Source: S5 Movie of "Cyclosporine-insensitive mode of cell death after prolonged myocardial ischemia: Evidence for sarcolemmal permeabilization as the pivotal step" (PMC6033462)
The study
The authors use confocal microscopy in isolated, Langendorff-perfused rabbit hearts to follow mitochondrial membrane potential and the integrity of the cell membrane (sarcolemma) in individual ventricular myocytes during reperfusion after 60–80 min of global no-flow ischemia.

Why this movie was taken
It is a second example recording from the Control group, meaning hearts given the electromechanical uncoupler BDM (20 mM) to stop motion and no other drug. The posterior left ventricular surface is imaged through a coverslip with a 20x lens. Green is TMRM, a dye retained by polarized mitochondria. Orange is YO-PRO1, a normally cell-impermeable nucleic acid dye that fluoresces strongly once inside a permeabilized cell, most brightly in nuclei. Single merged panel. 2D images were generally taken every 15–60 s; the exact interval, time after reperfusion and scale of this movie are not given. The field and focal plane can drift as the heart slowly changes shape. White arrows in the first frame are not explained in the text available.

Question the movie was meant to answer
How do the TMRM and YO-PRO1 signals change in individual myocytes during reperfusion, and how are any changes related in time and space?

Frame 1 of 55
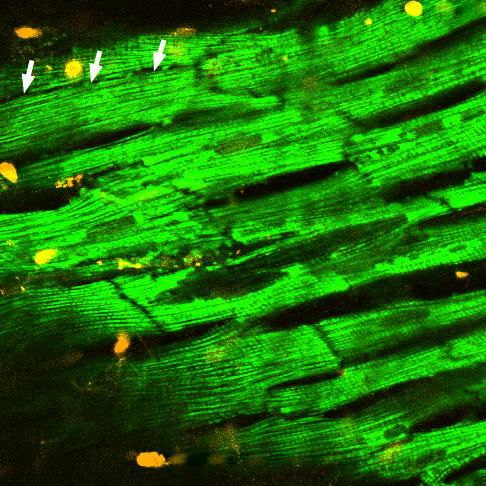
These are ventricular myocytes of the posterior left ventricle, rod-shaped cells joined end to end at intercalated discs, the dark stepped lines crossing the fibers. Their mitochondria lie in long rows between the myofibrils. Respiration normally holds the inner membrane at a strongly negative potential, which drives ATP synthesis and retains the cation TMRM; the ATP in turn powers contraction and the ion pumps. Ischemia stops respiration. Reperfusion restores oxygen but also brings oxidative stress and calcium load, which in other work can open the permeability transition pore and collapse the potential. The recording asks whether individual cells then lose potential, and whether the sarcolemma fails before, with or after that loss.

At this point most myocytes are energized: TMRM fills the striped mitochondrial rows almost throughout the field, so their mitochondria have kept or regained potential. Their sarcolemma appears largely intact, since several myocyte nuclei remain dim ovals with little YO-PRO1. The strongly YO-PRO1-positive nuclei are small and lie mostly along or between the fibers, so they probably belong to injured endothelial or interstitial cells. Dark clefts between myocytes are probably capillaries and interstitial space. The TMRM-poor spindle within one bright fiber could be local depolarization or a vessel indenting the cell, and the dim lower-left corner may simply lie out of focus.

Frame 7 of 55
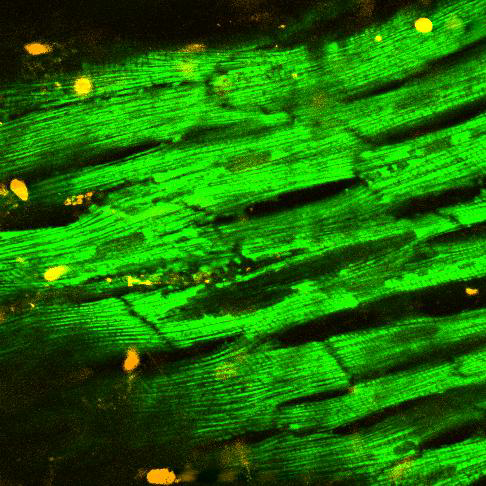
The myocytes hold their mitochondrial potential at this new time point: TMRM still fills the same longitudinal rows in essentially every cell, with no cell-wide loss and no depolarization front crossing a fiber. The opening frames repeat one held image, so this is a single real step and says little about slow change. The sarcolemma also shows no new failure. The oval myocyte nuclei remain dim, and the bright YO-PRO1 nuclei are the same small, probably non-myocyte ones seen at the start. The whole tissue has shifted together, as expected from slow changes in heart shape, so the cells' new positions don't reflect contraction of individual myocytes.

The TMRM-poor spindle keeps its outline and neither spreads nor refills. Over one step that only slightly weakens the idea of an expanding depolarization; a vessel, an indentation or a stable depolarized patch all remain possible. Respiration is probably still balancing proton leak and ATP demand. BDM lowers that demand by blocking contraction, although in isolated mouse myocytes it also inhibits respiration (PMC4760411). A brief opening of the permeability pore in a few mitochondria could go unseen at this resolution.

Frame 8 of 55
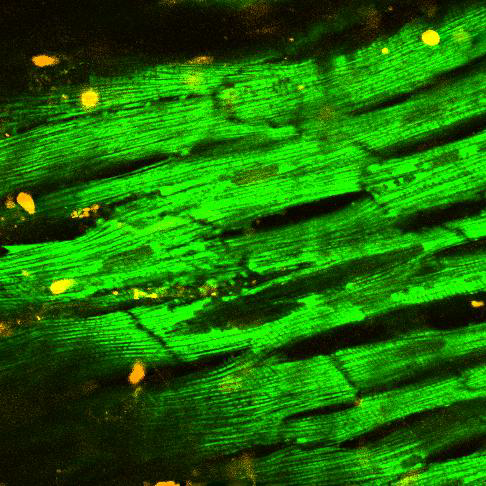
The myocytes remain energized and sealed: over this single interval no cell loses TMRM and no myocyte nucleus gains YO-PRO1. The whole field has slid together, carrying myocytes, clefts and the small YO-PRO1-positive nuclei by about the same amount, so the heart has moved under the lens while the cells themselves are essentially unchanged.

Brighter TMRM blocks beside dimmer rows keep their ragged edges through the shift, as does the TMRM-poor spindle. These contrasts therefore belong to the tissue and are not spreading. They could mark mitochondria that differ in density, depth or potential; TMRM brightness alone cannot separate these. Continued retention of the dye means that most mitochondria still hold a substantial potential, probably through respiration, although ATP-consuming reversal of the ATP synthase can also support it and isn't excluded here.

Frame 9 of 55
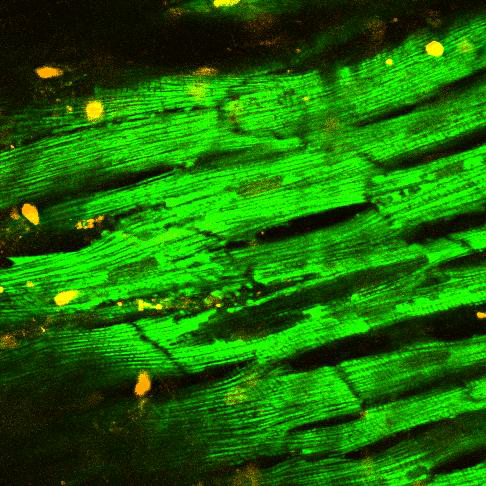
The myocytes keep their potential and their seal through another interval. TMRM still fills the mitochondrial rows on both sides of the intercalated discs, and no cell drops out as a unit. The tissue has again slid as a whole, and the YO-PRO1-positive nucleus now showing at the upper edge was carried into view rather than newly stained. Slight TMRM dimming in the uppermost fibers is no larger than a small focus change would produce.

The oval nucleus of one central myocyte shows faint YO-PRO1 speckle, but it did so before and has not clearly brightened. That could be slow dye entry through a mostly intact sarcolemma or just background where TMRM is excluded; a ruptured membrane should give a far stronger nuclear signal. The TMRM-poor spindle and the ragged bright blocks also keep their borders, so whatever separates them from their surroundings is stable at this timescale, with no sign of a spreading permeability transition.

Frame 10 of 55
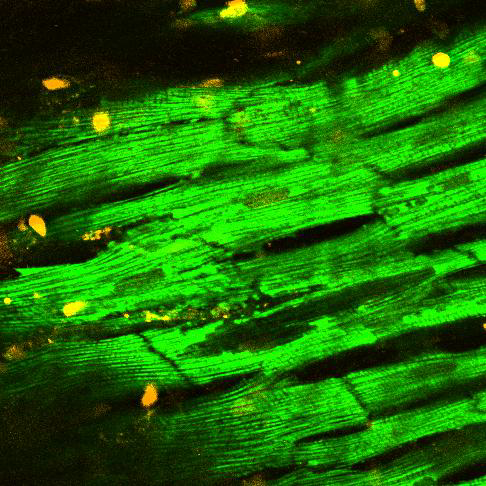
The myocytes in view stay polarized and sealed through this interval. TMRM still fills the mitochondrial rows right up to the intercalated discs, and each cell keeps its brightness relative to its neighbours while the tissue again slides as a whole. The slight dimming of the uppermost fibers has not progressed, which supports a focus effect over the start of depolarization there.

The central myocyte's nucleus still shows only faint YO-PRO1, far below the small bright nuclei, so its sarcolemma is probably still an effective barrier. The TMRM-poor spindle and the ragged bright blocks also keep their borders. Because neighbouring myocytes are coupled through gap junctions at the discs, a failing cell could in principle load its partners with calcium, but no cell here is visibly in the act of failing.

A sliver of TMRM-free tissue with diffuse YO-PRO1 has just entered the field beside the upper fiber bundle; too little shows to identify it. More of the tissue around the YO-PRO1-positive nucleus at the upper edge has also moved into view, with TMRM beside it; the two signals may come from different overlapping cells.

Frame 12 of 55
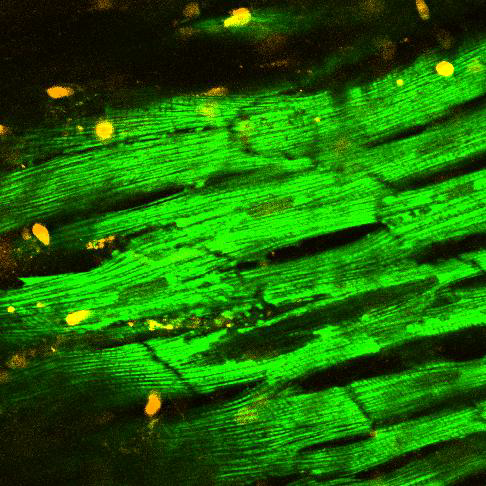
The myocytes that were in view remain energized and sealed through this interval. The tissue slides as a unit again, but TMRM stays in the same mitochondrial rows, no cell or group of mitochondria drops out, and the oval myocyte nuclei gain no clear YO-PRO1 signal. The TMRM-poor spindle and ragged bright blocks keep their borders, so there is still no sign of a spreading depolarization.

The drift has brought more of the tissue beside the upper fiber bundle into view: a stretch with no TMRM and a diffuse YO-PRO1 haze. It is probably cytoplasm of a myocyte that lost its potential and its sarcolemmal seal before this field was recorded, so one dead cell may already lie against living ones.

Just across one intercalated disc, a myocyte carries a short row of small, rounded TMRM-free gaps among polarized mitochondria. The gaps hold their number and arrangement, so they aren't spreading along the row. They could be vacuoles, lipid droplets or a few mitochondria that have already lost potential, and TMRM alone can't tell these apart. The sarcolemma there shows no failure, as the dim nucleus nearby has not brightened.

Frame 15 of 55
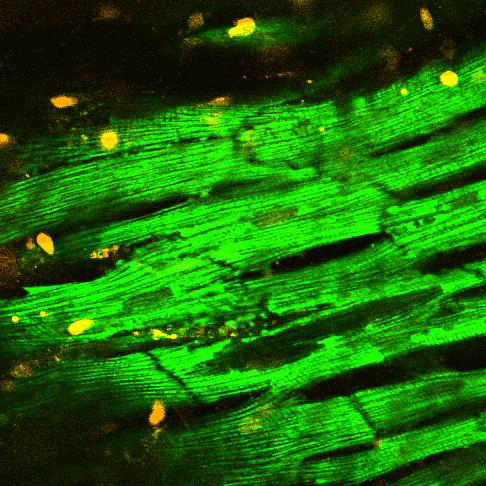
The myocytes stay polarized and sealed through this interval. TMRM remains in the same mitochondrial rows as the tissue slides together, no cell loses its dye as a unit, and the oval myocyte nuclei stay dim with YO-PRO1. Slight TMRM dimming in a few fibers is patchy and small enough to be focus, so I wouldn't call it depolarization yet. The small gaps beside the intercalated disc also keep their number and arrangement.

The TMRM-poor area is better described as two neighbouring patches. One is long with a smooth border, as a vessel pressing into the cell would give. The other has a ragged, stepped border against bright mitochondrial rows, so it could be a group of depolarized mitochondria, though tissue leaving the focal plane could look similar. Neither grows. Nearby, a strip of YO-PRO1-positive granules mixed with TMRM-bright globules is also unchanged, probably remnants of a cell injured earlier, and the adjoining myocytes remain energized.

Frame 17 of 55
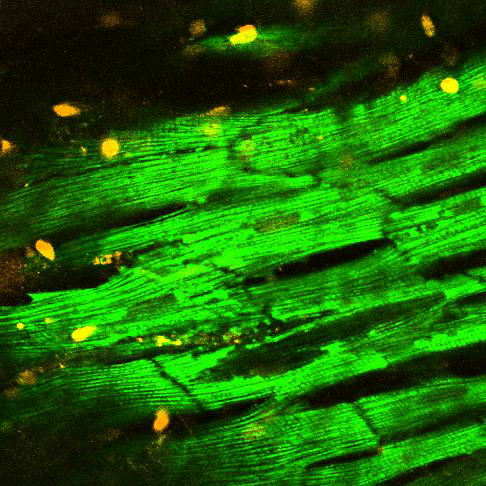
A myocyte in the upper fiber bundle is probably starting to lose its mitochondrial potential at one end. TMRM in its rows nearest the field edge falls by about 40% over these two steps and by nearly 20% midway along. The stretch nearest its stepped, dark disc line and the fibers below hold steady. A gradient inside one cell argues against bleaching or general dimming. YO-PRO1 shows no rise in the dimming rows, so no sarcolemmal leak is detectable there yet. The stretch that was already TMRM-free and YO-PRO1-positive lies beside the same end, but whether it provoked the loss can't be told.

The other myocytes remain polarized, and their oval nuclei stay only faintly YO-PRO1-positive. Both TMRM-poor patches and the ragged bright blocks keep their borders. The optical section has probably also shifted a little in depth, since a few tiny YO-PRO1 specks along the upper fibers fade while larger nuclei beside them stay bright. Tilt could therefore add to the dimming.

Another upper myocyte contains a cluster of small rounded TMRM-free gaps, already present before. Finding such gaps in polarized cells shows that they can coexist with an energized network, though what they are remains open.

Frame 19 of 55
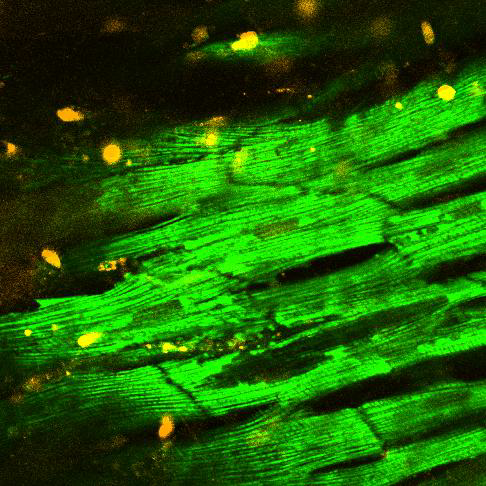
The upper myocyte is losing its mitochondrial potential from one end. TMRM rows at its end nearest the field edge are almost gone, down to roughly an eighth of their level before the dimming began, and those midway along have halved. The stretch toward its partner is still fully energized. The ragged border between dark and bright is probably a moving front, because the dark stepped line that looks like the intercalated disc lies farther along, beyond the bright stretch.

A faint, diffuse YO-PRO1 haze appears only now, after much of the far end has lost its TMRM. It is weak but spread along most of the cell, slightly raised even where the rows are still bright. That suggests dye has begun to enter and diffuse through the cytoplasm. No bright myocyte nucleus has appeared, so the size of the breach is unknown. Permeability transition driven by calcium and oxidants could produce this loss, but neither is reported here.

The optical section has also changed, sharpening the upper nuclei, dimming the short fiber above and blurring the TMRM-free gaps, so tilt contributes to some dimming. The central myocytes and both TMRM-poor patches are stable.

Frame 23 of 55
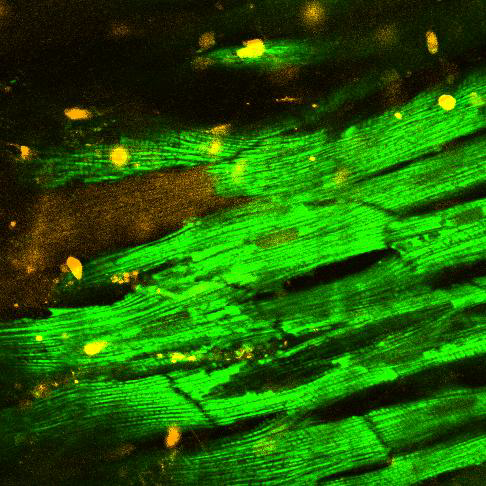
The upper myocyte finishes losing its mitochondrial potential as a wave, and it shortens as it fails. A ragged front sweeps through the remaining energized stretch in about three frames, then halts at a stepped border. That border repeats the outline of the dark line seen there before the wave, so it is probably the intercalated disc; the partner beyond it stays energized.

During the sweep, a small nucleus lying by the cell's far end and another over the partner are drawn about 15% closer together. Nearby granules are dragged less, and more distant cells hardly move, as expected if this cell is pulling on its surroundings. It has probably gone into partial contracture, through calcium entry or rigor as ATP falls, despite BDM. The last polarized rows become bright and disordered just before they go dark, perhaps through this bunching and dye release.

YO-PRO1 rises throughout the cell, including the stretch whose mitochondria are still polarized. Depolarization therefore preceded visible leak at the far end, while at the disc end dye arrived first. A brighter spot by the lower edge is probably its nucleus. A breach that lets calcium spread inward and open permeability pores fits the pattern, as does mitochondrial failure relayed cell-wide with leak following; these frames can't separate them.

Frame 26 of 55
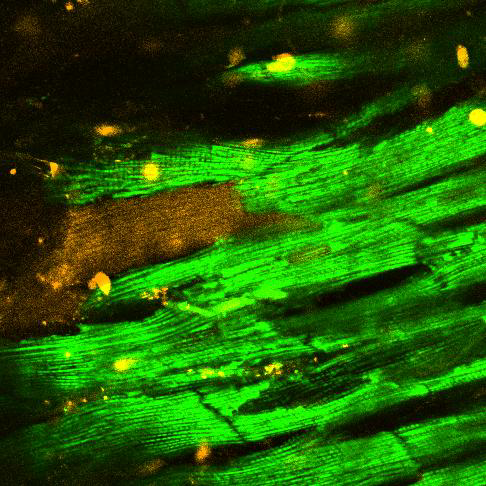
The failed myocyte goes on leaking while its end-to-end neighbor stays polarized. YO-PRO1 keeps building through the cytoplasm over these frames, without any return of TMRM, so dye is still entering and binding and the potential shows no recovery. The haze still stops at the stepped border, where the next cell's mitochondrial rows remain bright. Gap junctions could pass calcium across a disc, but in other work high calcium and acidity close them, which may be protecting the partner here.

A TMRM-poor, YO-PRO1-positive tongue lengthens from the lower corner of that border between two energized fibers. It could be the wave finishing a last finger of the cell. However, its edge is diffuse and the optical section shifts, fading a nearby nucleus, so some of it is probably the dead cell's tapered end entering focus.

The same shift reveals TMRM rows within the ragged lower patch, weakening the idea that it is a depolarized group. The central myocyte's nucleus remains dim, so that cell still appears sealed.

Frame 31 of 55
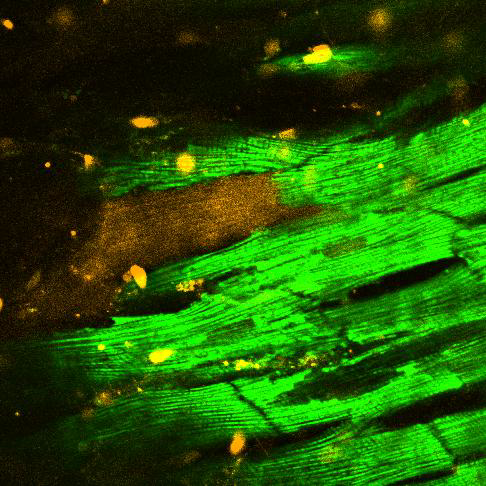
The failed myocyte stays depolarized and leaky, and the damage hasn't passed to its partners. No TMRM rows return inside it, its YO-PRO1 haze persists without a clear further rise, and the stepped border holds against the same energized neighbor. The slowing of dye gain may mean YO-PRO1 binding is nearing equilibrium, though depth changes blur that. Loss of potential looks irreversible over this period, as expected if the sarcolemma can no longer hold ions and substrates.

The tongue beyond the border held nearly steady, then shortened as the tissue moved to a different optical section. A dead cell's mitochondria are unlikely to repolarize just there, so this supports my suggestion that it was the cell's tapered end crossing the focal plane rather than an advancing wave.

The same shift brings a second dim, elongated TMRM-poor area into clearer view in a lower fiber, probably a myocyte nucleus. Like the central myocyte's nucleus, it carries only faint YO-PRO1, so both polarized cells still appear sealed.

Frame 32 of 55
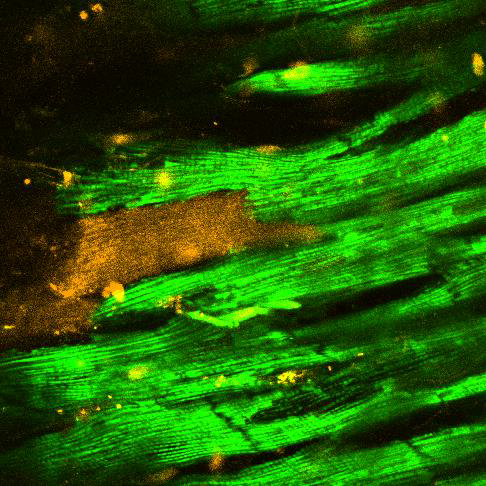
The failed myocyte stays depolarized and leaky while its end-to-end partner stays energized, and most of what looks new comes from a different depth of tissue. The stepped border holds and no TMRM rows return behind it. YO-PRO1 looks stronger in the dead cell, with a vague oval near its lower edge that is probably a nucleus. More dye binding is possible, but the section change could account for it. The tongue lengthens again, as expected if it is the cell's tapered end.

A smooth, branching TMRM-bright structure now lies over the central fiber, where only a paler track showed before. It lacks the myofibrillar rows of a myocyte, so it is probably a polarized capillary endothelial cell or pericyte on the myocyte surface. YO-PRO1 overlaps its middle weakly, so its seal is uncertain.

The surrounding myocyte dims but keeps its rows, arguing against depolarization. Both faint myocyte nuclei have left the section, so dye entry there can't be judged now.

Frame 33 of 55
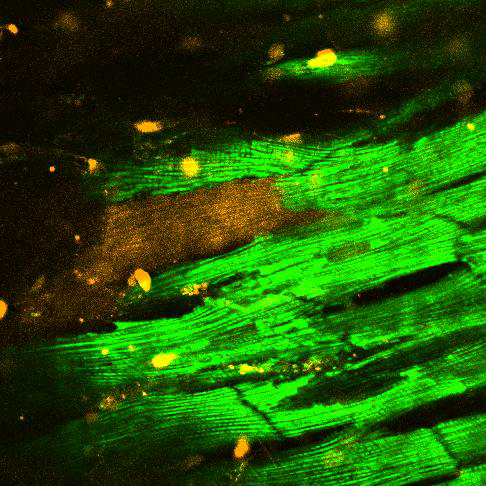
The failed myocyte remains depolarized and leaky while its end-to-end partner stays energized, and the optical section has swung back through the tissue. The YO-PRO1 haze weakens and the vague oval fades, so the stronger signal one frame ago was mainly depth rather than fresh dye entry. The tongue fades again too, as a tapered cell end leaving the section would.

The branching TMRM-bright structure has nearly gone, and bright mitochondrial rows fill the central fiber where they had dimmed. That confirms these myocytes had kept their potential, and fits a capillary cell or pericyte lying at a different depth, though its own depolarization can't be excluded.

The central myocyte's nucleus returns as a faint oval, far weaker than the small YO-PRO1-positive nuclei, so its sarcolemma still appears sealed. The short upper fiber loses TMRM while the nucleus on it sharpens; refocusing is the likelier cause, but partial depolarization there remains possible.

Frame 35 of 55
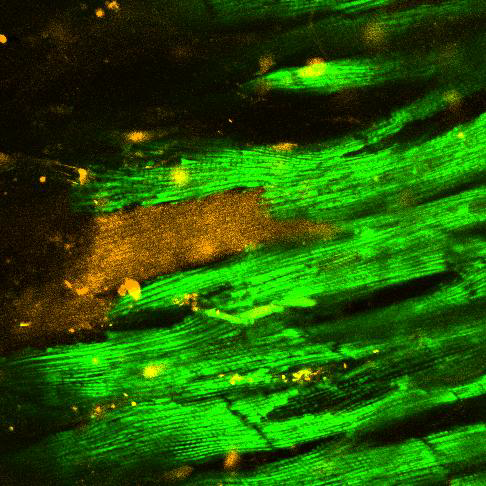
The failed myocyte stays depolarized and leaky behind the same stepped border, while its neighbors stay energized; the tissue has mostly returned to the depth seen three frames ago. Its YO-PRO1 haze strengthens, the tongue lengthens and the vague oval near its lower edge returns. Since these rise and fall together with depth, they don't show fresh dye entry, and the oval is probably one of the dead cell's nuclei.

The short upper fiber regains TMRM rows as the nucleus on it blurs, so its earlier dimming was a focus effect rather than partial depolarization. Likewise, the branching structure over the central fiber returns TMRM-bright, so the cell had kept its potential while out of section. Its elongated middle carries moderate YO-PRO1, probably the nucleus of a capillary cell or pericyte with some dye entry, though overlap with another cell is possible.

TMRM rows also show again inside the ragged lower patch, further evidence against depolarized mitochondria there. The central myocyte's nucleus has left the section.

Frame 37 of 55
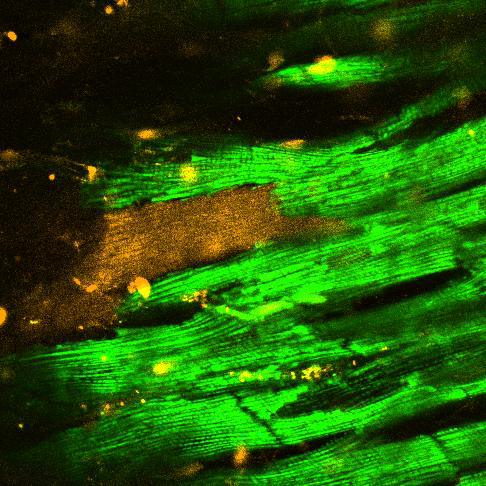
The failed myocyte stays depolarized and leaky, and its end-to-end and lateral partners keep their potential, so its damage has not spread visibly since the wave stopped. No TMRM rows return behind the stepped border, and the neighbors' mitochondrial rows stay bright right up to it.

The dead cell's YO-PRO1 haze weakens slightly and the tongue and the branching TMRM-bright structure fade a little with it, as expected from a small change in depth rather than dye loss or new depolarization. The haze has a faint lengthwise grain, perhaps because dye is bound between myofibrils that still keep their alignment. The cell shows no further shortening beyond what it underwent during the wave. BDM did not prevent that contracture, but by weakening crossbridges it may have kept it partial, short of the extreme hypercontracture that calcium overload causes in other work.

A faint oval, probably the central myocyte's nucleus, is coming back into section. It remains only weakly YO-PRO1-positive among polarized rows, so that cell still appears sealed.

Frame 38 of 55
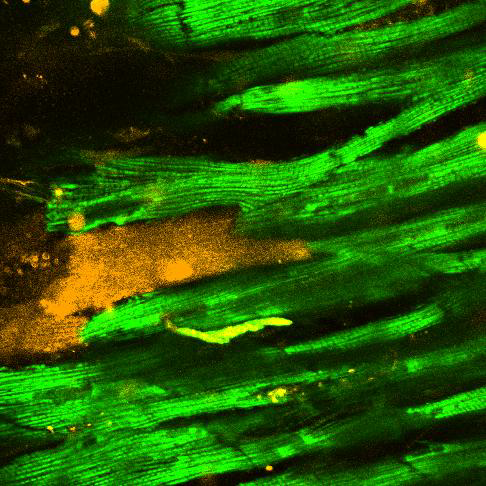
The failed myocyte is now clearly a dead, permeabilized cell. The vague oval near its lower edge has resolved into a compact nucleus, far more YO-PRO1-positive than the surrounding cytoplasm. This answers my earlier doubt about rupture: the sarcolemma admits enough dye to stain the nucleus. The haze is also stronger, but a large depth change accompanies it, so how much is fresh dye entry is uncertain. The stepped border, tongue tip and nucleus have moved together, so damage has not spread. The stretch beside it that was already YO-PRO1-positive before the wave brightens too and shows lengthwise grain, which fits permeabilized myocyte cytoplasm with aligned myofibrils.

TMRM rows have appeared in upper fibers that looked nearly empty, so those myocytes were out of section rather than depolarized. Central fibers dim without gaining YO-PRO1, consistent with depth.

The branching structure is now a sharp, winding body with TMRM and YO-PRO1 along most of its length, too long for a nucleus alone. It is probably a capillary cell or pericyte still holding potential despite some dye entry, perhaps through channels rather than rupture, though signal overlap remains possible.

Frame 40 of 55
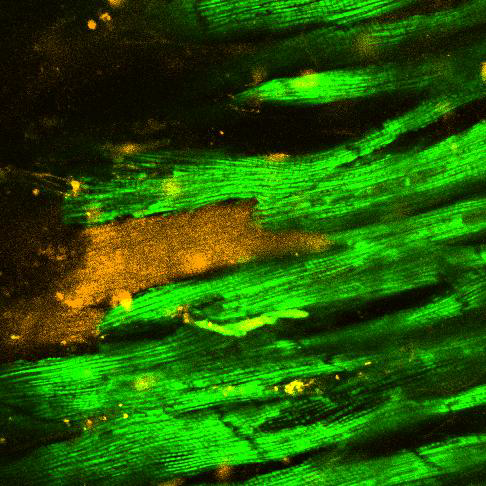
The failed myocyte stays depolarized and permeabilized, and its death still hasn't spread. The stepped border travels with the tissue, no TMRM rows return behind it, and the partner beyond it and the fibers alongside remain energized. The dead cell's nucleus blurs and dims a little, while TMRM rows reappear in central and lower fibers that had darkened. A return toward the earlier depth explains both, so those neighbors had kept their potential. The dead cell's overall YO-PRO1 hardly changes.

The winding cell keeps TMRM while its YO-PRO1 weakens. Bound dye rarely leaves a cell so quickly, so this is probably also a section effect, and how much dye that cell holds remains uncertain.

A TMRM-poor oval appears in the polarized myocyte beside the winding cell's end. It is probably a nucleus with little YO-PRO1, implying an intact sarcolemma. The YO-PRO1-positive body returning at the dead cell's lower edge and the diffuse spot in a lower fiber lie where small bright nuclei were seen before the section shifted. They are probably the same non-myocyte nuclei coming back toward focus, so they don't report new dye entry.

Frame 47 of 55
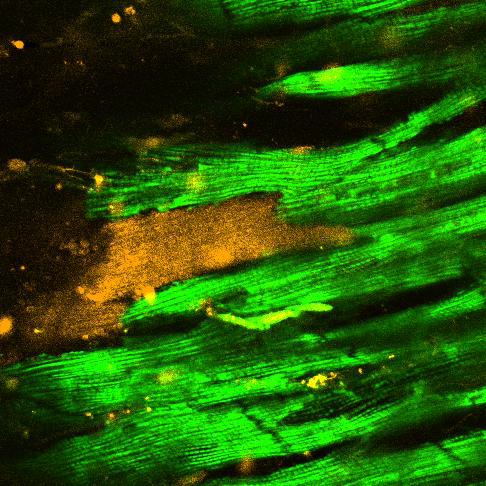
The dead myocyte is close to a stable end state, and its neighbors remain energized. Across these frames, the tissue slides together at a fairly steady depth, so dye levels can be compared better than before. The dead cell's YO-PRO1 rises by only about 4%, as expected if binding to its nucleic acids is slowing, and no TMRM rows return. The distance from the stepped border to its far ragged end is unchanged, so it keeps the shortened length it took on during the wave without contracting further or relaxing.

The partner across the border and the fibers alongside keep their mitochondrial rows, so neither calcium nor oxidants from the dead cell have caused visible failure there. The dimmer YO-PRO1-positive stretch beside its far end is probably a second, earlier-dead myocyte: it had no TMRM and carried YO-PRO1 while this cell was still polarized, which a branch sharing its cytoplasm would not.

The winding cell keeps TMRM with little clear gain in YO-PRO1. The diffuse spot in the lower fiber stays similar among polarized rows, as a small nucleus slightly out of focus would, so it gives no evidence that the myocyte there is rupturing.

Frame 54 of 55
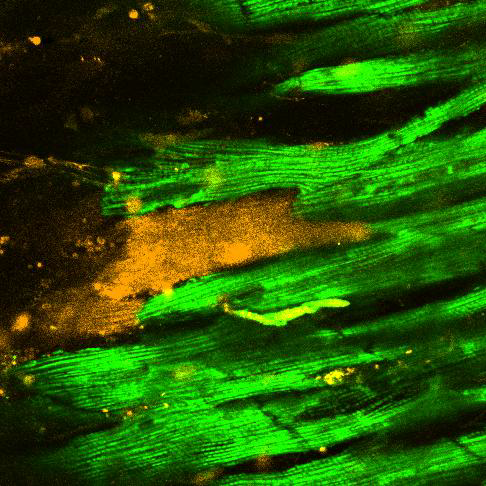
The dead myocyte shows no recovery, and its energized neighbors still resist failure. No TMRM rows return inside it, while the mitochondrial rows across the stepped border and alongside stay bright as the tissue slides together. It holds the shortened length reached during the wave, with no further contracture.

Its nucleus gradually becomes more distinct and the whole-cell YO-PRO1 strengthens by a few percent, levelling off toward the end. Slow dye binding to DNA and RNA could continue through the open sarcolemma. However, the small nucleus at its lower edge fades meanwhile and upper TMRM rows sharpen, so a small depth change probably contributes.

The adjoining YO-PRO1-positive stretch keeps its end against the energized fiber and shows lengthwise grain, as expected of permeabilized myocyte cytoplasm with aligned myofibrils. Having been permeabilized before the wave, it is probably a second dead cell, and the fiber it touches has nevertheless stayed polarized. The winding cell looks richer in YO-PRO1 but keeps TMRM, so slow dye entry without depolarization is possible, though depth could also explain it. The TMRM-poor oval beside it remains dim, consistent with a sealed myocyte.

